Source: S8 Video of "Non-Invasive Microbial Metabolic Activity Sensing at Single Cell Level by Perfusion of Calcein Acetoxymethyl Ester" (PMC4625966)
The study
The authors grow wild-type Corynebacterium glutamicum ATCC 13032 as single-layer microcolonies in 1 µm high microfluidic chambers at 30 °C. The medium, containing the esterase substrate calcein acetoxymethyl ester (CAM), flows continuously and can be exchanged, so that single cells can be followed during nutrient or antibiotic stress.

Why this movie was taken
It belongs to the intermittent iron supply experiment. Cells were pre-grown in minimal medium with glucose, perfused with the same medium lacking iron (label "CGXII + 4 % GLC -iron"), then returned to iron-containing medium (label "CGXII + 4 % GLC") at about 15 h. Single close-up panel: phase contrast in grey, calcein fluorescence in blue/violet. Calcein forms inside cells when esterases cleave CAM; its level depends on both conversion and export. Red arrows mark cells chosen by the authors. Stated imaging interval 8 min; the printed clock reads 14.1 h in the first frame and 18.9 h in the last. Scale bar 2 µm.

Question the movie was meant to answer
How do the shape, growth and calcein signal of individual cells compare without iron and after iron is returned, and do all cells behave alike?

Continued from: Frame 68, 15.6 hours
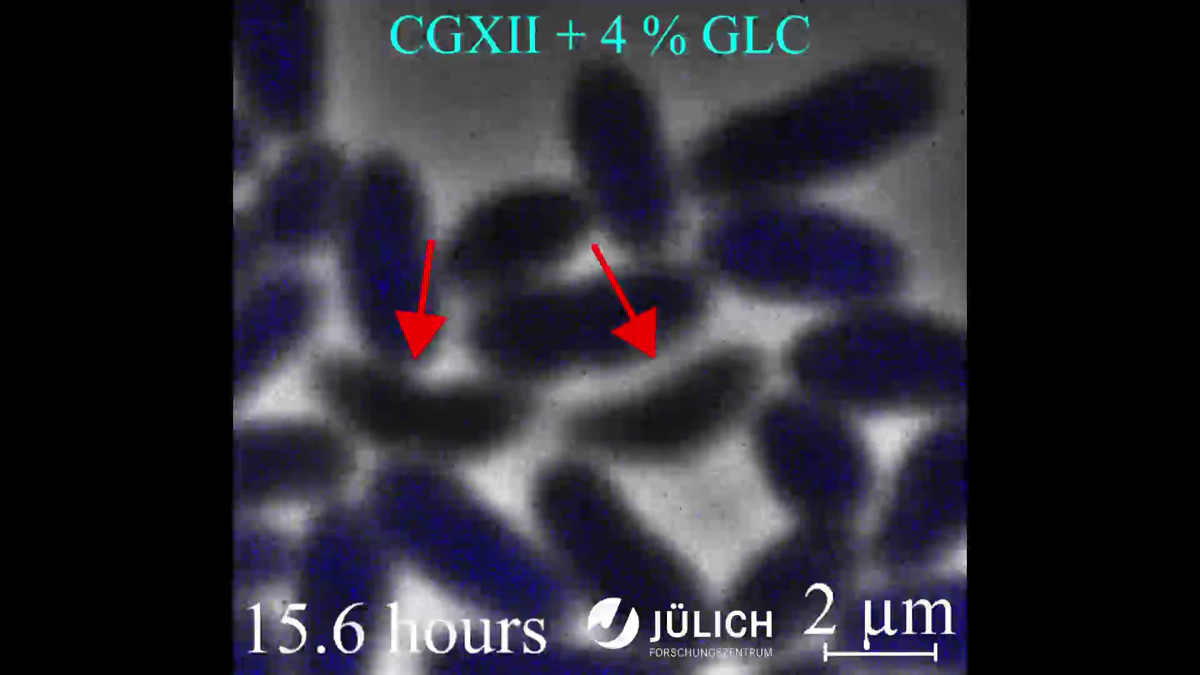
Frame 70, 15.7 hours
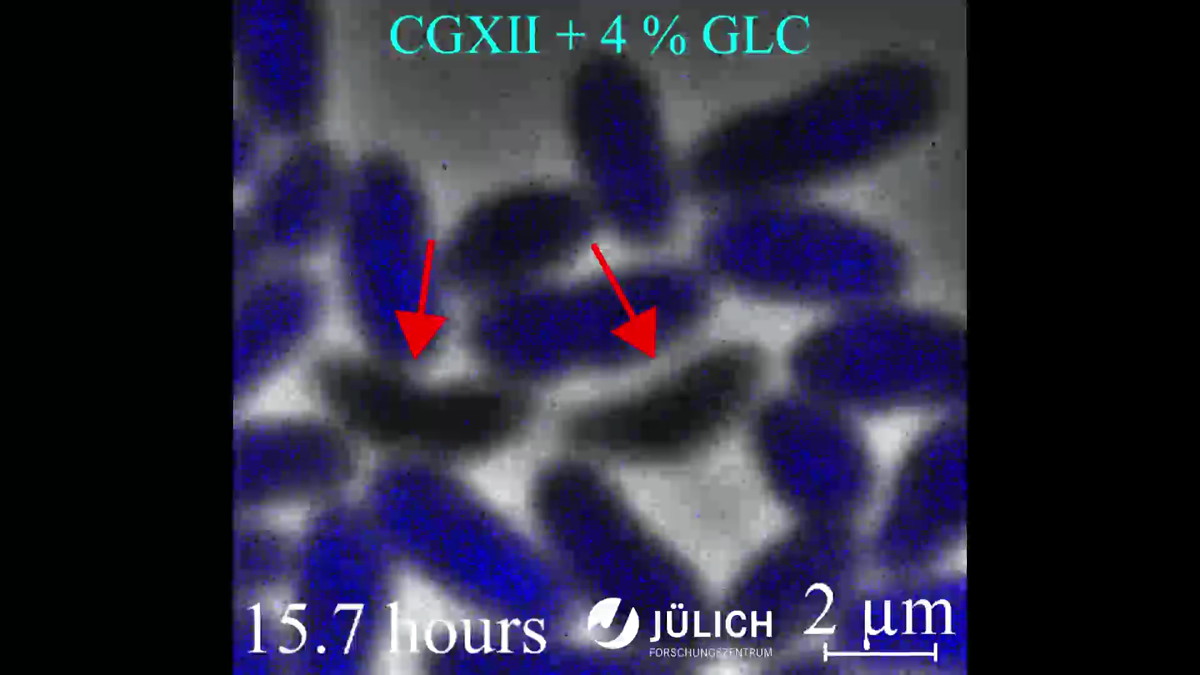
The intact cells now gain calcein together, two- to fivefold within about one imaging step and soon after the medium change. The cell just below the left arrowed one becomes brightest, and even the almost dye-free cell at the open edge gains a little. Both collapsed cells stay nearly empty, which fits leaky membranes that cannot hold product.

The medium exchange itself, rather than iron, is the likeliest trigger. In the colony-wide movie of this experiment, cells brighten just as fast, one step later, when iron is first withdrawn at 3.7 h, and again here. Fresh CAM arriving with each new medium would do this; briefly slowed export during the exchange is also possible. Fluorescence outside the cells does not jump here in that movie, so a change of exposure or display gain is unlikely. Iron quenching would act the opposite way, so it is not dominating.

The survivors show no measurable elongation, new constriction or division in this step, so brighter calcein does not mean growth has resumed. The rise shows that the dimmer cells can still convert and retain some dye, so weak label alone was not a sign of death.

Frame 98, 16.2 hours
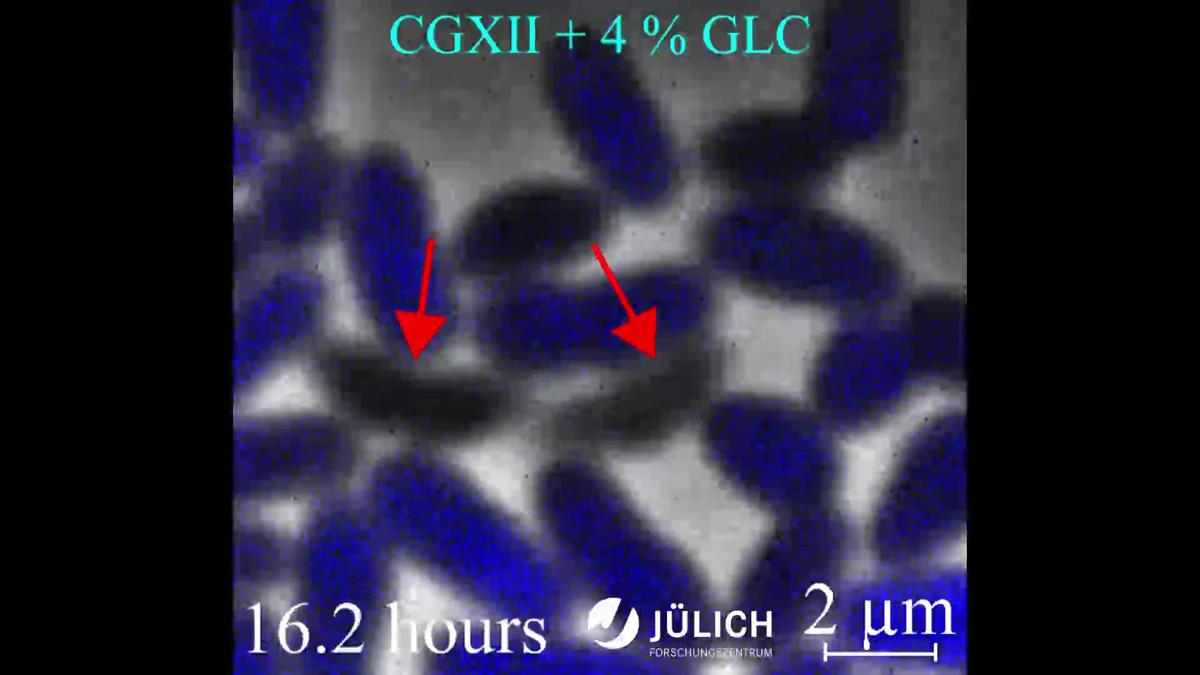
Two intact cells now complete division after iron's return, and in each pair the daughters hold unequal calcein. The cell to the right of the arrowed pair separates between about 16.0 and 16.1 h; by 16.2 h, the long cell at the open edge has folded into two daughters, one well labelled and one nearly dye-free. Their sudden angles fit snapping. In the first cell the two ends differ by 16.0 h, just before it separates. In the long cell the halves already differed about threefold in calcein at 14.1 h, so a closed septum probably isolated their cytoplasms for some two hours before the wall tore. That division therefore finishes work begun without iron and does not show iron-driven growth. Neighbours shift too, but elongation stays close to the detection limit.

The right arrowed cell shrinks further and fades in phase, as if losing dense cytoplasm, although tilting out of focus could contribute; neither collapsed cell recovers dye.

The shared calcein rise peaks around 15.8–16.0 h and then falls by a quarter to more than half. The colony relaxes in the same way after the earlier switch to iron-free medium, so this looks like a response to the exchange rather than lasting metabolic recovery.

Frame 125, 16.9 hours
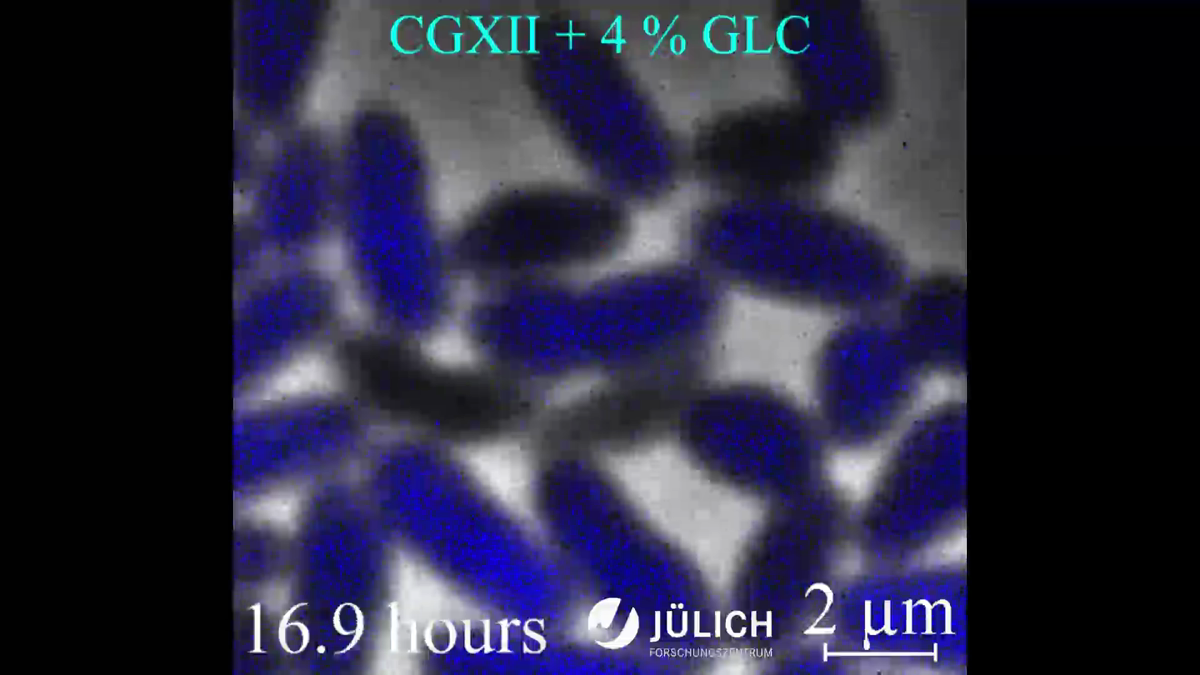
Some surviving cells now probably speed up slow elongation, more than an hour after iron returned. The labelled cell at the open edge extends outward by roughly 0.5 µm while its inner end stays nearly fixed, the nearly calcein-free cell beside it is about 0.3 µm longer, and the labelled cell behind them gains about 0.2 µm; turning or blur could account for part of this. These gains are well below healthy growth, fitting a lag while iron-dependent enzymes are rebuilt, and they mean that low calcein does not equal death.

The cell just above the arrowed pair is bent near its middle, with a shallow notch, perhaps at a septum, but its daughters have not separated. The upright cell draws away from the left arrowed cell. Several labelled cells brighten again after the peak that followed the medium change, whereas the divided pair on the right dims, so calcein balances are diverging between cells.

Both arrowed cells stay dye-free, and the right one thins and fades further as a neighbour moves against it.

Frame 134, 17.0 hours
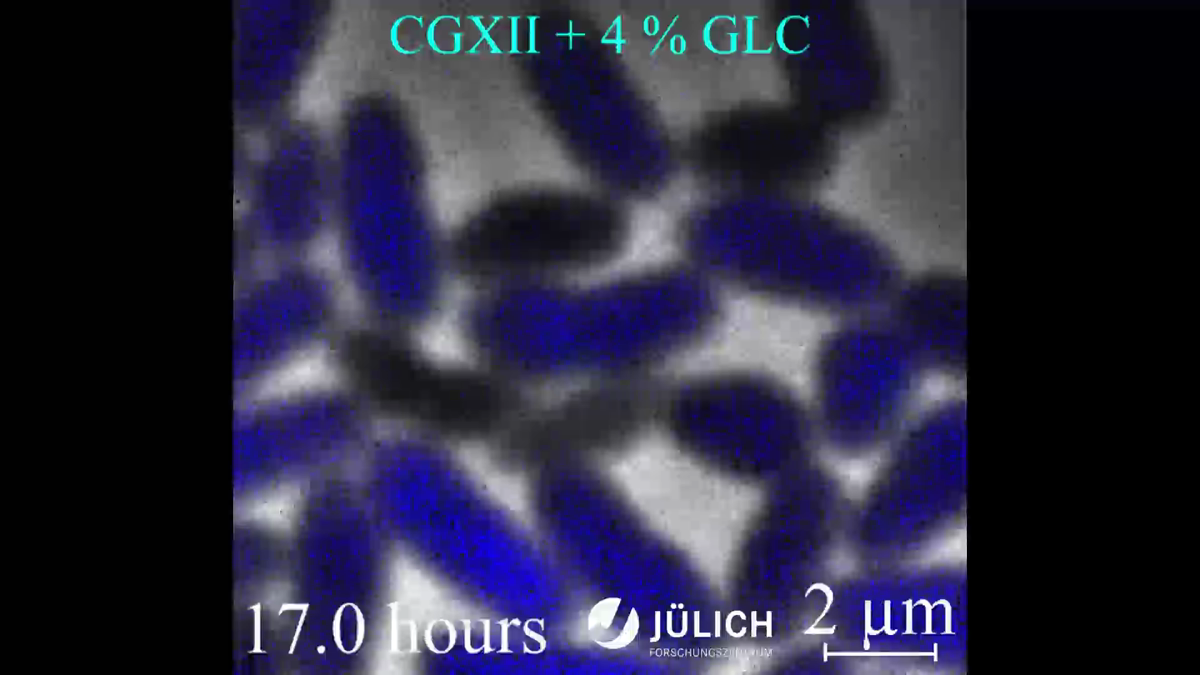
The collapsed right arrowed cell now behaves like an empty, passive body. Within one imaging step it slides roughly 0.5 µm toward the left arrowed cell, while the upper daughter of the neighbouring divided pair shifts about 0.2–0.3 µm the same way. The daughter probably pushes it, perhaps as its own sister presses from behind; several other cells also shift, so flow or general crowding may contribute. The collapsed cell stays pale in phase and without calcein, as expected if dense cytoplasm has been lost and its membrane has not resealed.

The notched cell above the arrowed pair has not separated. Its two halves now seem to differ slightly in calcein, which would fit a closed septum, but the difference is close to noise and its notch looks shallower.

The labelled cells at the open edge mainly move without measurably lengthening, so this step does not strengthen the case for resumed elongation. The cell below the left arrowed one remains brightest, while several others dim slightly: survivors still differ in how they make or keep calcein.

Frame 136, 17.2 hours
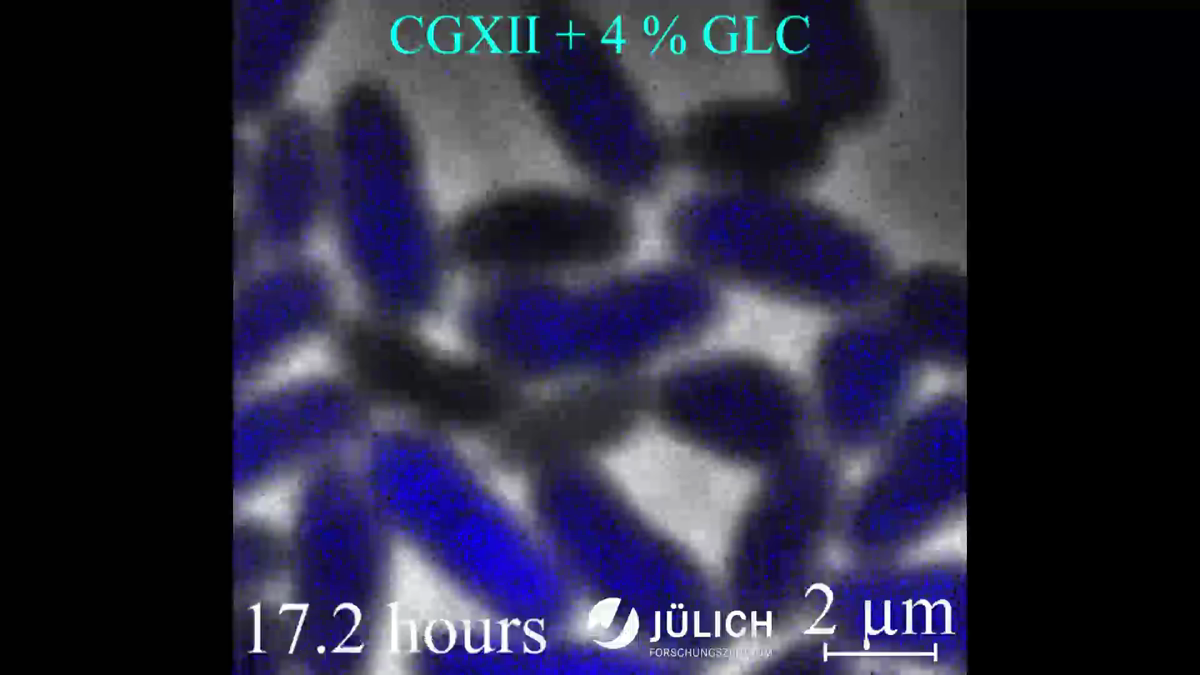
The crowded colony keeps pushing on its dead member. The upper daughter of the divided pair moves a further 0.3 µm toward the collapsed right arrowed cell, and its lower sister follows. This time the collapsed cell's far end stays put while its visible length falls by about 0.3 µm, so the daughter is probably compressing or overlapping an empty, low-turgor body rather than sliding it. The left collapsed cell shifts slightly, and neither body regains calcein.

Several survivors also move while the notched cell stays fixed and undivided, so this is not one uniform drift. Growth of cells out of view could supply the push, but flow remains possible. The labelled cell at the open edge shifts about 0.3 µm without clearly lengthening. The brightest cell, below the left arrowed one, may gain 0.1–0.2 µm at its upper end, close to the blur, and brightens a little while most neighbours do not. Its calcein balance therefore still differs from theirs, with no firm link to growth.

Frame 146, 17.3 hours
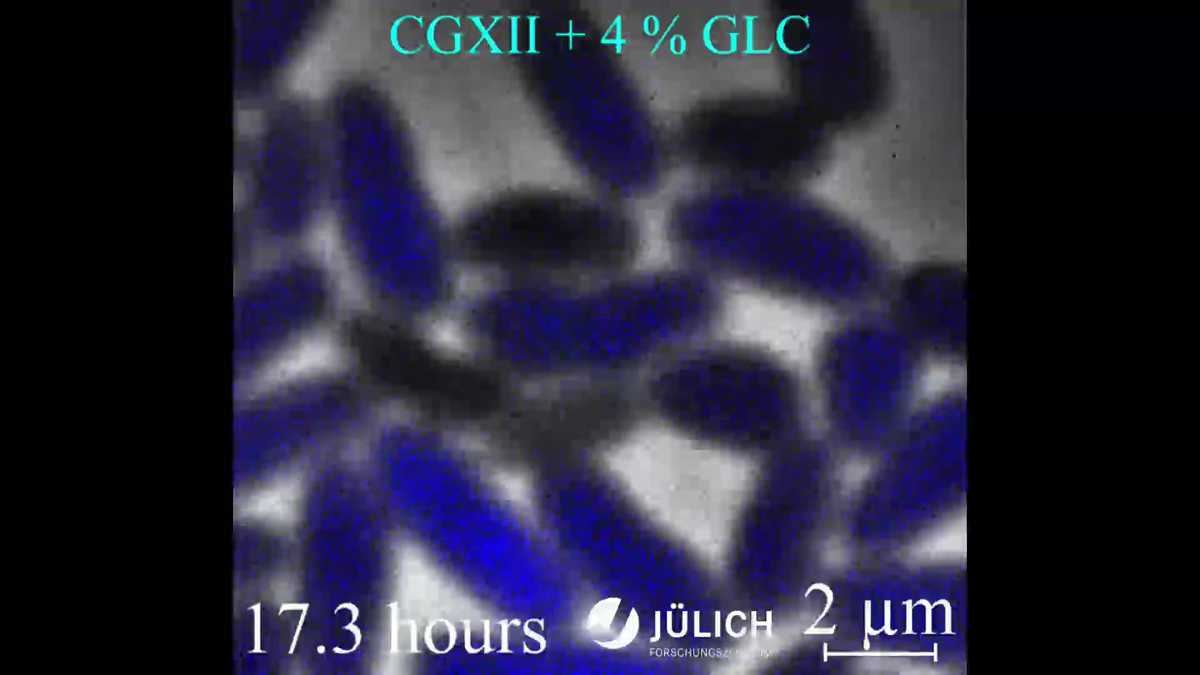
The survivors' growth remains slow at best, about two hours after iron returned. The nearly calcein-free cell above the notched one extends its free end by perhaps 0.1 µm while its other end stays almost fixed. This is close to the blur, but its direction fits the gain suspected earlier and would again mean that weak calcein does not rule out growth. The upright labelled cell mainly pivots, its lower end swinging toward that neighbour by 0.2–0.3 µm, so crowding or flow is still rearranging the colony.

The upper daughter presses slightly further onto the right collapsed cell, whose pale body looks shorter and more squashed, as expected without turgor. Neither collapsed cell regains dye.

The notched cell remains undivided, and its halves now look more equal in calcein, which weakens the evidence for a sealed septum. Several labelled cells dim slightly together, probably reflecting CAM supply or imaging rather than separate metabolic changes, while the cell below the left collapsed one stays by far the brightest.

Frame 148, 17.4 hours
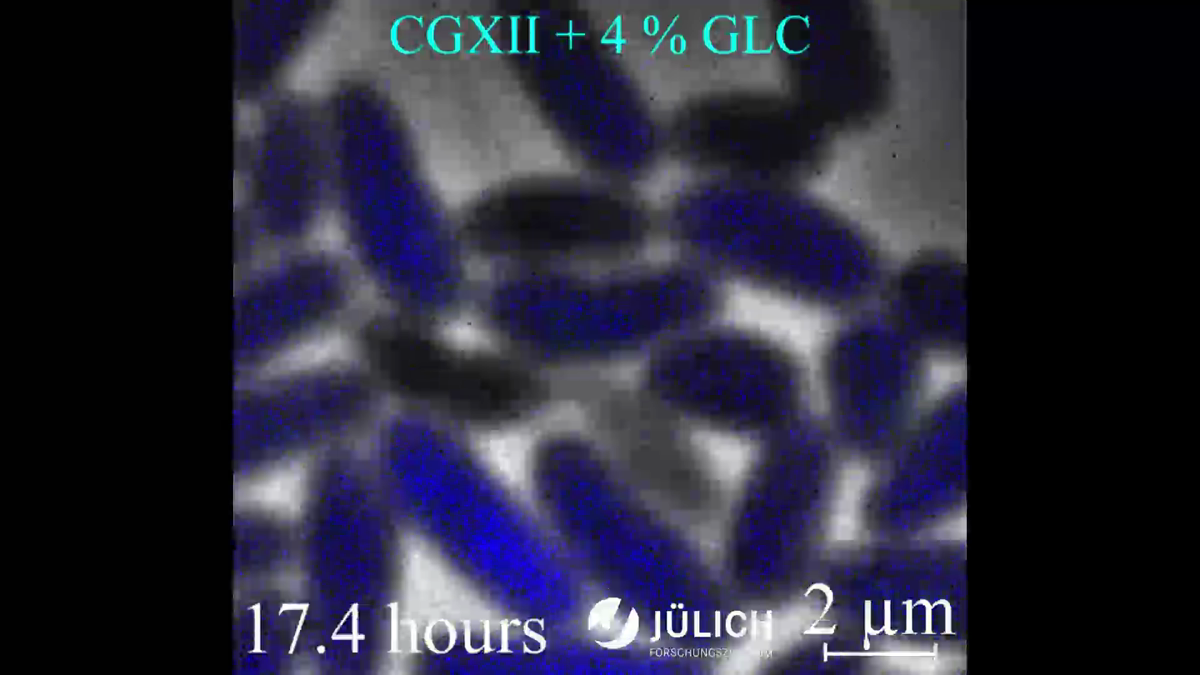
The collapsed right arrowed cell swings through a large angle within one imaging step. Its pale body now lies in the open space between the divided pair and the labelled cell below, which suggests the crowd has squeezed it free. It looks slightly longer here, so my earlier reading of a squashed, shortened body was at least partly overlap or tilt. It is still pale and dye-free, probably a wall sac that has lost most of its cytoplasm. The left collapsed cell slides about 0.3–0.4 µm toward the vacated place but stays darker in phase, so it seems to have kept more dense material: the two dead cells differ.

Several survivors, including the divided pair, shift 0.1–0.3 µm toward the colony's open edge. Growth deeper in the colony would push them that way, though flow is not excluded. No cell clearly lengthens. The notched cell stays undivided and looks shorter, and the uneven calcein pattern persists.

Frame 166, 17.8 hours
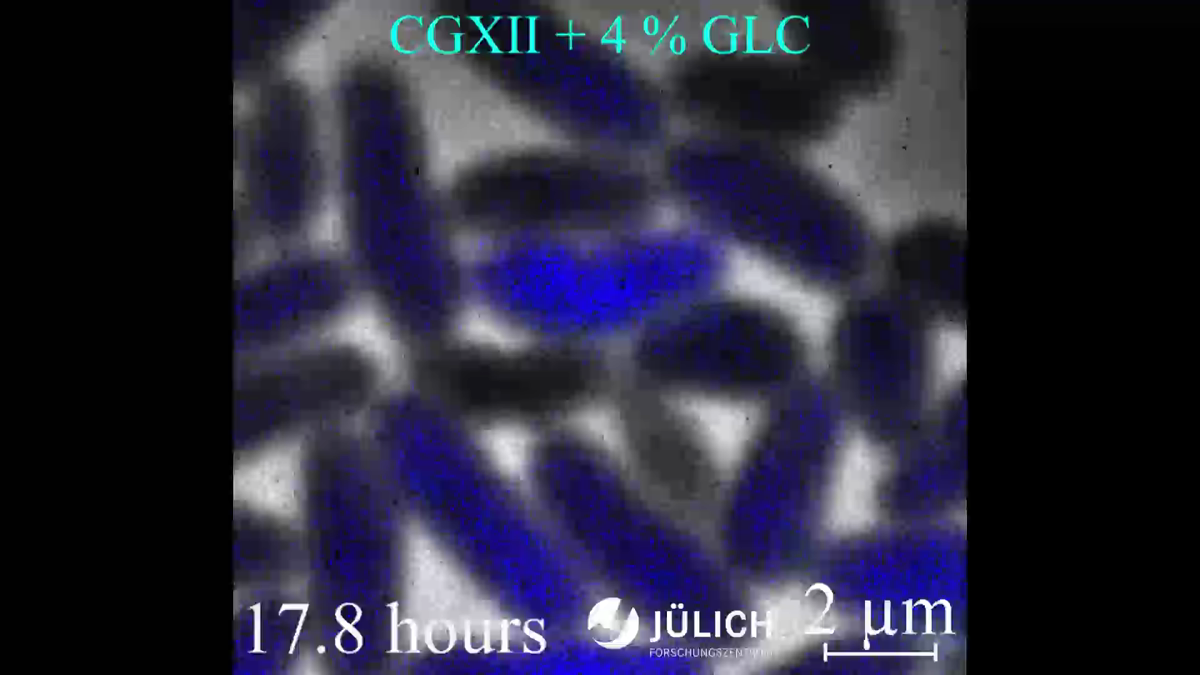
The notched cell above the collapsed pair now changes its calcein balance on its own. It brightens about threefold over 24 minutes, from among the dimmer survivors to one of the brightest cells in view, while the former brightest, below the left collapsed cell, fades along with several others. One shared CAM supply or exposure cannot drive such opposite changes. The bright cell probably exports less calcein or takes up CAM faster; falling energy for export or a disturbed envelope would do either, so the gain need not mean recovery. It stays intact and undivided, and both halves brighten, so a sealed septum remains unproven.

Elongation is now clear in other cells. The upright cell lengthens by about 0.6 µm, both ends moving outward as it straightens, and the fading cell below the left collapsed one by about 0.4 µm. Both lose a quarter to a third of their calcein while gaining only about a tenth in length, so dilution alone cannot account for the loss; stronger export is plausible. The brightening notched cell gains far less, so here brightness and growth run opposite ways.

The left collapsed cell is displaced further and the right one looks smaller; neither regains dye.

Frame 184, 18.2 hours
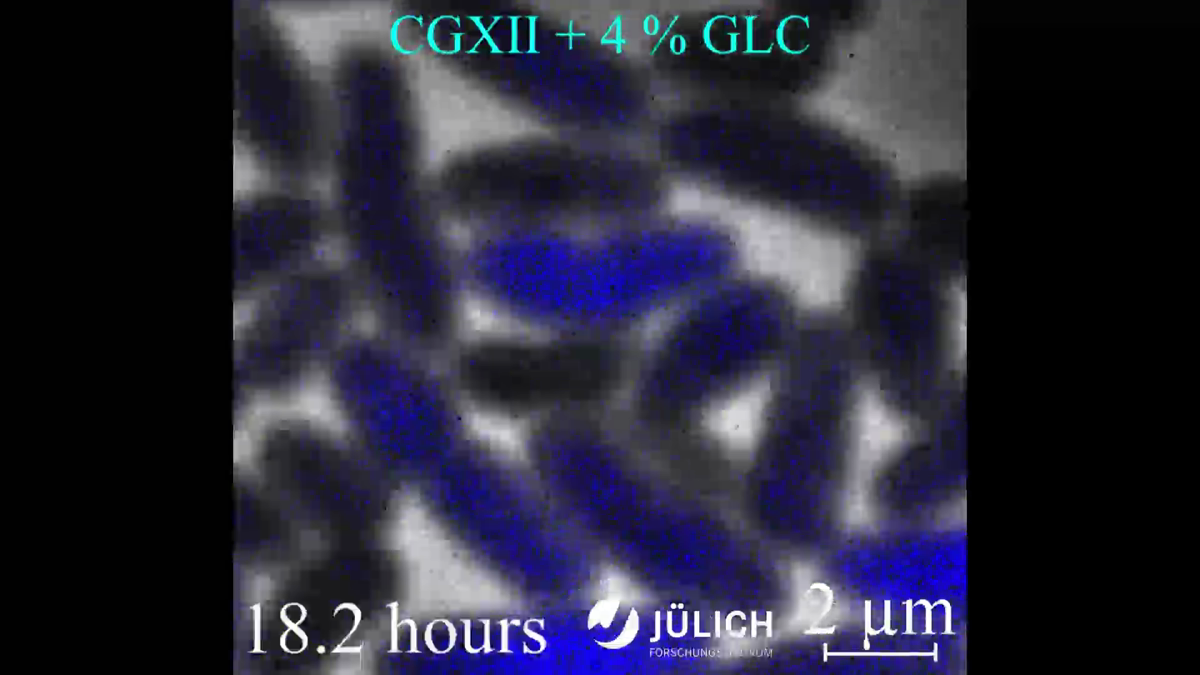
Survivors now grow more clearly, about three hours after iron returned. The upright cell, the nearly calcein-free cell above the notched one and the upper daughter of the divided pair each lengthen by roughly 0.3 µm in 24 minutes. The left collapsed cell does not, so focus alone is an unlikely cause. The wider colony agrees: its area now expands by nearly a fifth per hour, against about 6% per hour soon after the switch. Iron-dependent respiration and metabolism have probably recovered enough to support wall synthesis. Low calcein clearly did not rule out regrowth.

Division also advances in the last step: the cell at the lower left folds into two tilted segments, probably by snapping. The cell below the left collapsed one elongates fastest, by about 0.8 µm, and in the last step narrows part-way along its length, suggesting a septum, though its halves remain aligned. Neighbours shift outward, consistent with growth-driven pushing.

Calcein falls in many growing cells by more than dilution should cause. Restored energy for export is plausible, but altered supply could contribute. The upper daughter brightens slightly, so the change is not uniform. The notched cell remains brightest, though it dims as it starts to lengthen, making failing energy a less convincing reason for its earlier brightening.

